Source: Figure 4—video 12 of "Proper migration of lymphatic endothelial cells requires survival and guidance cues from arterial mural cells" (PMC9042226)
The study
The authors use live imaging, cell ablation and inhibitors in zebrafish embryos to ask which cells and signals act on lymphatic endothelial cells (LECs) as they leave the horizontal myoseptum of the trunk.

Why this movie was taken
It is the drug-treated trunk overview in a test of ERK signalling; DMSO-treated embryos are the controls, in separate movies. A living, anaesthetised Tg(fli1a:nEGFP);Tg(-5.2lyve1b:DsRed2) embryo was put in 10 µM SL327, a MEK inhibitor that blocks ERK activation, from 51 hpf. fli1a:nEGFP marks endothelial nuclei; lyve1b:DsRed2 marks veins and lymphatics. The movie's colours are not stated; from their shapes, magenta is probably the nuclei and white the lyve1b signal (the printed figure uses green and grey). Single panel, confocal stack images. The printed clock runs from 00:00:00 to 17:32:53 (h:min:s). Imaging start is given as 57 hpf in the figure legend but 51 hpf in the video caption. No scale bar is visible in the frames supplied.

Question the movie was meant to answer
How do trunk LECs behave over time (position, number, division, fate) when ERK activation is blocked?

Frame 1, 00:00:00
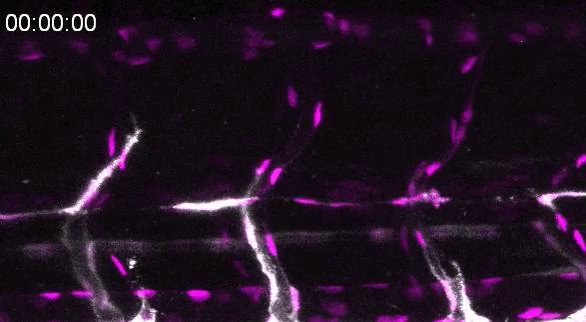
This is the trunk of a zebrafish embryo as it builds its first lymphatics. Endothelial nuclei mark the dorsal longitudinal vessels near the back, the segmental vessels linking them to the axial vessels, and a row low in the trunk that probably belongs to the dorsal aorta. The strongly lyve1b-positive tissue at the lower edge is probably the cardinal vein.

In earlier work, Vegfc acting through Flt4 (Vegfr3) drives venous sprouts from that vein. Some remodel segmental vessels into veins; others supply LECs that lodge at the horizontal myoseptum, then leave along arterial segmental vessels, dorsally or ventrally, to form the trunk lymphatics. ERK acts below Flt4 and helps specify and sprout LECs. Because SL327 was added at 51 hpf, after most sprouting, the test is mainly whether established LECs still need ERK to migrate, divide or survive.

LECs have already reached the myoseptum: one strongly lyve1b-positive, spindle-shaped cell lies along it, and elongated, dimmer cells continue the line. In the neighbouring segment a bright process slants dorsally to a thin tip, either a LEC starting to leave or a vein retaining reporter. Venous stalks still join several sites to the vein. One frame cannot show whether ERK inhibition has slowed anything, and the conflicting start times leave prior drug exposure anywhere from about zero to six hours.

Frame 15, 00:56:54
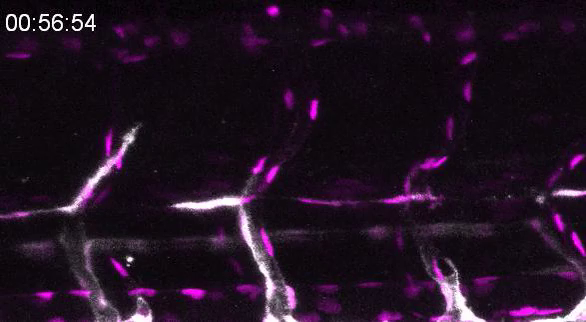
Endothelial cells divide and rearrange under the MEK inhibitor, while the myoseptal LECs mostly pull in toward their vessels. The LEC at the edge of view loses the short arm it held toward the ventral vessel, then draws its near end back along the myoseptum, leaving a small lyve1b-positive remnant. This is probably retraction from a former attachment; the rest of the cell lies out of view. Beyond the slanting process, the nucleus of a dimmer LEC starts sliding along the myoseptum toward that process's base.

In the third segmental vessel, above the myoseptum, two dim nuclei lie end to end at the start with nEGFP spread along the vessel around them. Half an hour later they are compact and more than twice as far apart, and the haze clears within the hour. This is very probably the end of a division, which may have begun before the drug took hold. The venous-stalk nucleus in that segment stays put for the first half hour, then slides ventrally toward the vein while the stalk above it fades, perhaps as the sprout regresses. The spindle-shaped LEC and the slanting process barely shift, but an hour is too short to call them arrested.

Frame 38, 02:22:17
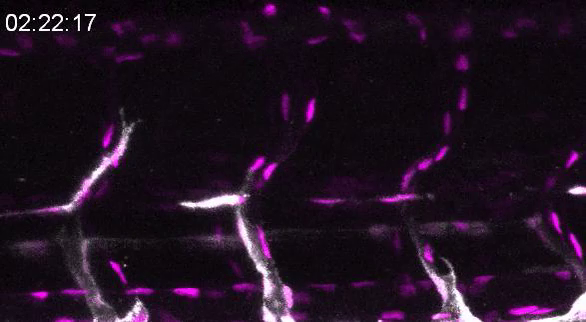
The myoseptal LECs remain motile under the MEK inhibitor, but what moves, moves inward. The clearest case is the dimmer LEC beside the slanting process: its nucleus travels about a fifth of a segment along the myoseptum in under an hour and a half and nearly reaches the vessel junction, trailing a thin lyve1b-positive process. Nuclear translocation therefore still works without ERK activation, if the block is effective. The spindle-shaped LEC stays at its vessel junction and gradually withdraws its free tip, becoming shorter and thicker, while a tiny process pokes out past the junction. The LEC at the edge of view keeps retreating and its remnant disappears. Such withdrawal could reflect weakened Flt4-ERK signalling, but also ordinary probing.

The slanting process is the exception: its tip frays, bends dorsally, then forks into fine protrusions, so its cytoskeleton can still probe, with little net gain. In the third segmental vessel, dorsal to the myoseptum, crowded nuclei separate into a chain late on, with no mitotic figure captured.

The venous-stalk nucleus has moved back dorsally and a thin lyve1b-positive stalk persists above it, so my suggestion that this sprout was regressing now looks doubtful.

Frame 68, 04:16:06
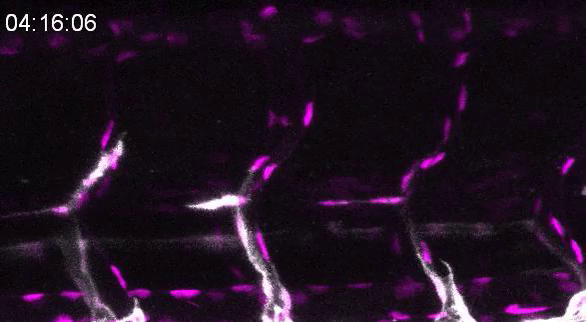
The myoseptal LECs are still held near the myoseptum after more than four hours of imaging under the MEK inhibitor, and the one protrusion that looked exploratory has collapsed. The slanting process loses its fine forks within half an hour, stays blunt, then ends shorter and ragged, so its probing gave no dorsal progress. The LEC nucleus that had been sliding along the myoseptum stops at its base, so this structure now holds at least two LECs, one body on the vessel and one at the junction. The spindle-shaped LEC stays anchored and shortens a little more. In the next segment, the process past the junction disappears and two myoseptal nuclei draw closer together. In a DMSO-treated control, a LEC with a similar starting process along a segmental vessel has reached the dorsal trunk by this time, so a normal pause looks less likely than failed migration.

The vein's curved sprout shortens and re-extends, so membrane dynamics continue. Beside the second segmental vessel, a dim elongated nucleus rounds up, then becomes two joined lobes. That could be a division or a deforming, perhaps dying, nucleus; with frames about 28 minutes apart and no separated daughters, I cannot choose. It carries no obvious lyve1b signal.

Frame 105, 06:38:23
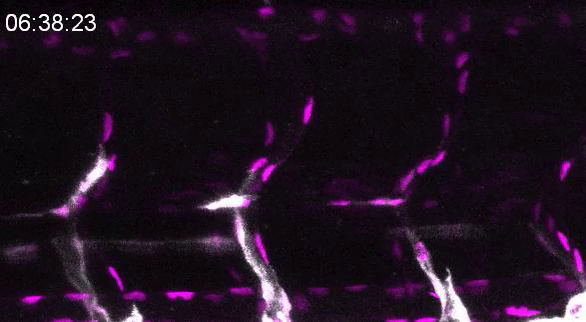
The myoseptal LECs remain at their vessel junctions past six and a half hours under the MEK inhibitor, still slowly shortening rather than leaving. The spindle-shaped LEC keeps its nucleus at the junction while its free tip pulls back a little further, and a short process again reaches past the junction. The two nuclei along the next myoseptum also stay, the outer one shifting slightly toward the vessel. The slanting LEC loses its ragged tip and becomes blunt, retreating until it draws level with a lyve1b-negative nucleus that has stayed in place; that nucleus probably belongs to the segmental vessel beside it, so the LEC is sliding back along its arterial support. Continued reshaping without departure fits a loss of ERK-supported migration.

Endothelial cells elsewhere still move: one nucleus in the third segmental vessel climbs dorsally toward its neighbour. The vein's curved sprout retracts to a shorter, straighter spike.

The two-lobed nucleus keeps that shape for about half an hour, then appears as one slender nucleus aligned with the vessel. No second daughter is visible, so temporary deformation now seems likelier than division or death.

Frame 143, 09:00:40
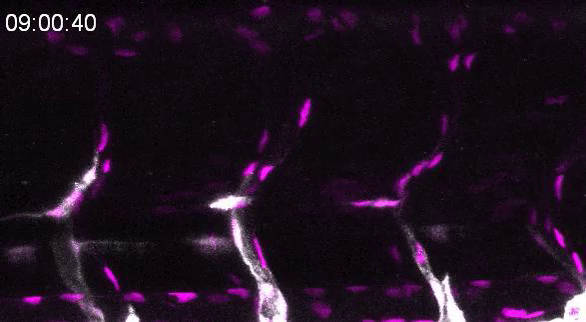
The myoseptal LECs are pulling in further toward their vessels, with none leaving after nine hours of imaging under the MEK inhibitor. The spindle-shaped LEC keeps its nucleus at the junction as its free tip withdraws to within a few micrometres of a resting length; its process past the junction lengthens, then shortens again. In the next segment the outer nucleus slides inward until it abuts its partner at the vessel. The slanting LEC sends up a thin dorsal spike, which then thins and dims while the nucleus in its shaft sinks toward the one already parked at its base. At the edge of view, the LEC that had retreated pushes a thin process back into view for about an hour, then withdraws it, so it is still alive and probing. Protrusions thus form, but nuclei move toward the junction rather than out along the vessel, consistent with lost ERK-supported migration.

In the third segmental vessel, two stacked dorsal nuclei move side by side. Both were already separate, so this is rearrangement, not division.

Below the myoseptum, a faint segment-long band breaks between about 07:35 and 08:03, leaving a compact patch around a nucleus; a similar band in the third segment shortens. Their blurred, segment-spanning shape suggests muscle fibres with stray reporter expression, possibly retracting or degenerating, rather than LECs.

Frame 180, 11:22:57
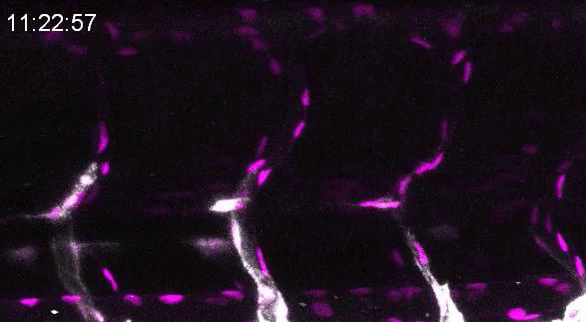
An endothelial cell in the dorsal part of the second segmental vessel divides, the first division captured from start to finish, while the myoseptal LECs stay put. Its slender nucleus shortens into a bright, compact body by 10:26. By 10:54 two dim nuclei lie end to end with nEGFP spread along the vessel between them, as expected when the nuclear envelope breaks down and re-forms. By 11:22 both daughters are bright and separated along the vessel. The cell has no obvious lyve1b signal, so it is probably blood endothelium. The same signature was already present in the third vessel as imaging began, but this division comes after at least eleven hours in the drug, so MEK inhibition does not block every division; this cell may have passed its ERK-dependent step, or inhibition may be incomplete.

The LECs show neither division nor departure. The spindle-shaped LEC barely shortens, and the next myoseptal pair stays packed against its vessel. The slanting LEC's dorsal end pulls back slightly and becomes beaded, perhaps through retraction or early damage, though the two nuclei near its base look intact. The vein's small spike beside that segment shrinks nearly out of view.

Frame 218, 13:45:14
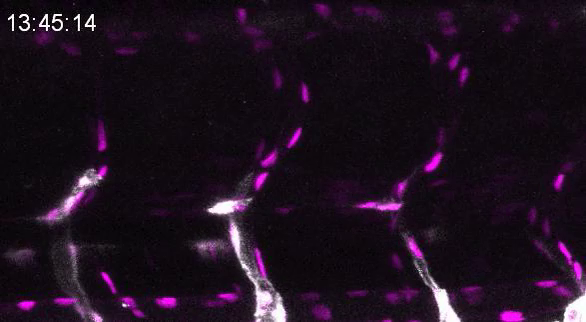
The myoseptal LECs have settled into a hold: under the MEK inhibitor they survive, but none divides or leaves in this interval. The spindle-shaped LEC has stopped shortening and its free tip merely sharpens, while the next pair stays packed at its vessel. The slanting LECs still remodel locally. The beaded dorsal end opens into a small hollow loop against the segmental vessel and the thin process along the myoseptum shortens and dims, but the two nuclei near the base stay put and look intact, weakening the damage reading.

Blood endothelium remains more mobile. The two daughters in the second segmental vessel move further apart, confirming the division, and two nuclei beneath them go from side by side to in line, probably spreading cells along the vessel wall. Just ventral to the third-segment junction a slender nucleus appears by 13:45; it is dim and lacks LEC-like lyve1b signal, so it is more likely vessel endothelium than a LEC leaving ventrally. Vessel cells thus keep rearranging where LECs stall, fitting a greater LEC dependence on ERK.

A dim nucleus appears between the second and third vessels at 13:16, and another nearer the myoseptum at 13:45. If they are one cell, it moves far faster than these LECs and may be a wandering blood-lineage cell; two sightings cannot settle that.

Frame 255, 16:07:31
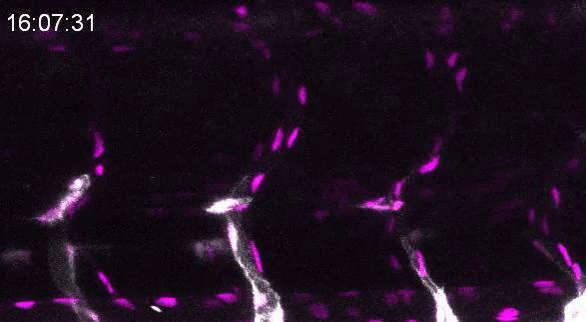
The myoseptal LECs are still held at their vessels under the MEK inhibitor, and what moves is contact and nuclear position within the group. The slanting cell closes its small loop and draws its blunt dorsal end away from the segmental vessel, so it probably loses a foothold for dorsal migration. In the third segment, the outer nucleus of the myoseptal pair tilts dorsally while the inner one becomes compact at the vessel. No daughters appear, so this could be crowding or early mitotic rounding. The spindle-shaped LEC barely changes.

Other endothelium remains mobile: in the second segmental vessel, a nucleus climbs to lie beside the lower daughter of the earlier division, and the third venous-stalk nucleus slides toward the vein within a persisting lyve1b-positive stalk.

A dim nucleus recurs between these vessels, repeatedly shifting back and forth along the myoseptum and changing shape. That strengthens the case for a wandering cell, perhaps a myeloid cell with fli1a reporter, although its identity is unproven.

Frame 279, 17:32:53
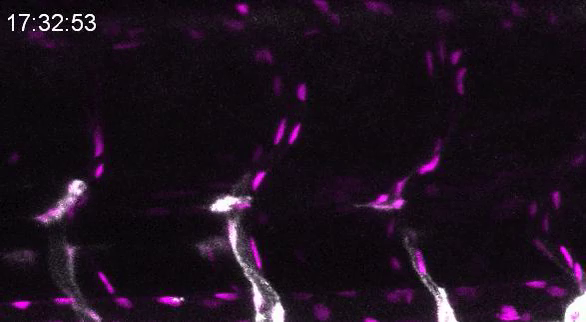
The myoseptal LECs finish more than seventeen hours of imaging under the MEK inhibitor alive, with no division or departure seen among the cells in view. In the third segment, the outer nucleus slides back toward the vessel and lies just dorsal to its partner, while a thin lyve1b-positive process lengthens along the myoseptum. Two nuclei are clear in this overlapping cluster and no separating daughters appear, so my suggestion of early mitotic rounding now lacks support, although overlap could hide a third nucleus. The cell can extend a protrusion, but its nucleus does not follow, as if ERK were needed for sustained migration more than for probing.

The spindle-shaped LEC loses its sharp tip and becomes lumpy. The slanting LEC's dorsal end pulls back and rounds into a knob by the last frame, probably from retraction, although early damage remains possible.

The dim wandering nucleus approaches the third vessel, moves away, then is nearly lost from view, unlike the held LECs. In the DMSO control, by this time, LECs line one segmental vessel from the myoseptum to the dorsal trunk, while others still lie along the myoseptum. Survival without departure here therefore fits ERK supporting LEC departure, though one embryo of each kind cannot establish it.

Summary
Trunk LECs come from Vegfc-driven venous sprouts, lodge at the horizontal myoseptum, and normally leave along arterial segmental vessels. ERK acts downstream of Flt4 in this pathway. Here the LECs were already at the myoseptum at 00:00 under SL327, and over 17.5 h they drew in toward their vessel junctions instead of spreading. The spindle-shaped LEC kept its nucleus at its junction while its free tip withdrew, losing more than half the cell's length, nearly all by 09:30. The slanting structure holds at least two LECs: one nucleus slid in along the myoseptum and stopped at its base by 04:16, while its dorsal process forked at 02:22, collapsed by 04:16 and ended as a knob at less than half its starting height. In the third segment, the outer nucleus joined its partner at the vessel by 09:00, and a thin process re-extended late. The LEC at the edge of view retreated, briefly pushed a process back into view at 07:06–08:03, then was lost, so its fate is unknown. Blood endothelium stayed active: nuclei moved along segmental vessels, one division was very probably finishing in the third vessel at 00:00–00:28, and another ran from 10:26 to 11:22 in the second.

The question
With ERK activation blocked, the LECs that could be followed survived and stayed at the myoseptum, with no division, dorsal or ventral departure, or death seen. Comparing 00:00, 09:00 and 17:32 shows the nuclei gathered at their vessels and the cell bodies shortened; 02:22 shows that protrusions could still form. In the DMSO control movie, a LEC with a similar starting process reached the dorsal trunk in about four hours and more nuclei followed, while other LECs stayed at the myoseptum. The contrast supports a need for ERK in departure, and LECs were likewise stuck at the myoseptum when Vegfc-Vegfr3-Erk signalling was inhibited by another drug at 2.5 dpf (PMC8308560). The answer is still partial: one embryo per condition, few cells, and overlapping nuclei make "no division" weak. Fate is read only from persistent lyve1b signal, the movie does not report ERK activity, and the start-time conflict blurs staging.

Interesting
Protrusion, nuclear movement and departure come apart. The slanting LEC forks at 02:22 and a third-segment LEC extends a process late, yet neither nucleus follows; another nucleus crosses at least a quarter of a segment in about four hours, but toward the junction. ERK may support outward, guided migration or adhesion rather than motility itself. I am moderately confident; imaging LEC actin and an ERK activity reporter, with drug washout, would test it.

A segmental-vessel cell divides at 10:26–11:22, long after the drug was added, and its neighbours keep rearranging. SL327 is known to switch off Erk in segmental-vessel endothelium (PMC8175085, 15 µM, 28 hpf), so blood endothelium at this stage may need ERK less, or inhibition at 10 µM may be incomplete. The division is convincing, its meaning uncertain; phospho-ERK staining and EdU counts in both cell types, across doses, would separate these.

Venous outgrowths also regress. The spike beside the third stalk dwindles to a nub by 11:51 and is gone by 13:45, and by 17:32 that stalk ends bluntly below the myoseptum. This need not be a drug effect: in the DMSO control a venous stalk thins, fragments and loses its link to the myoseptal LECs between about 09:00 and 11:00. Stalk withdrawal is probably normal, and lyve1b could merely have dimmed. A pan-endothelial membrane marker, scored across treated and control embryos, would show whether ERK changes its timing.

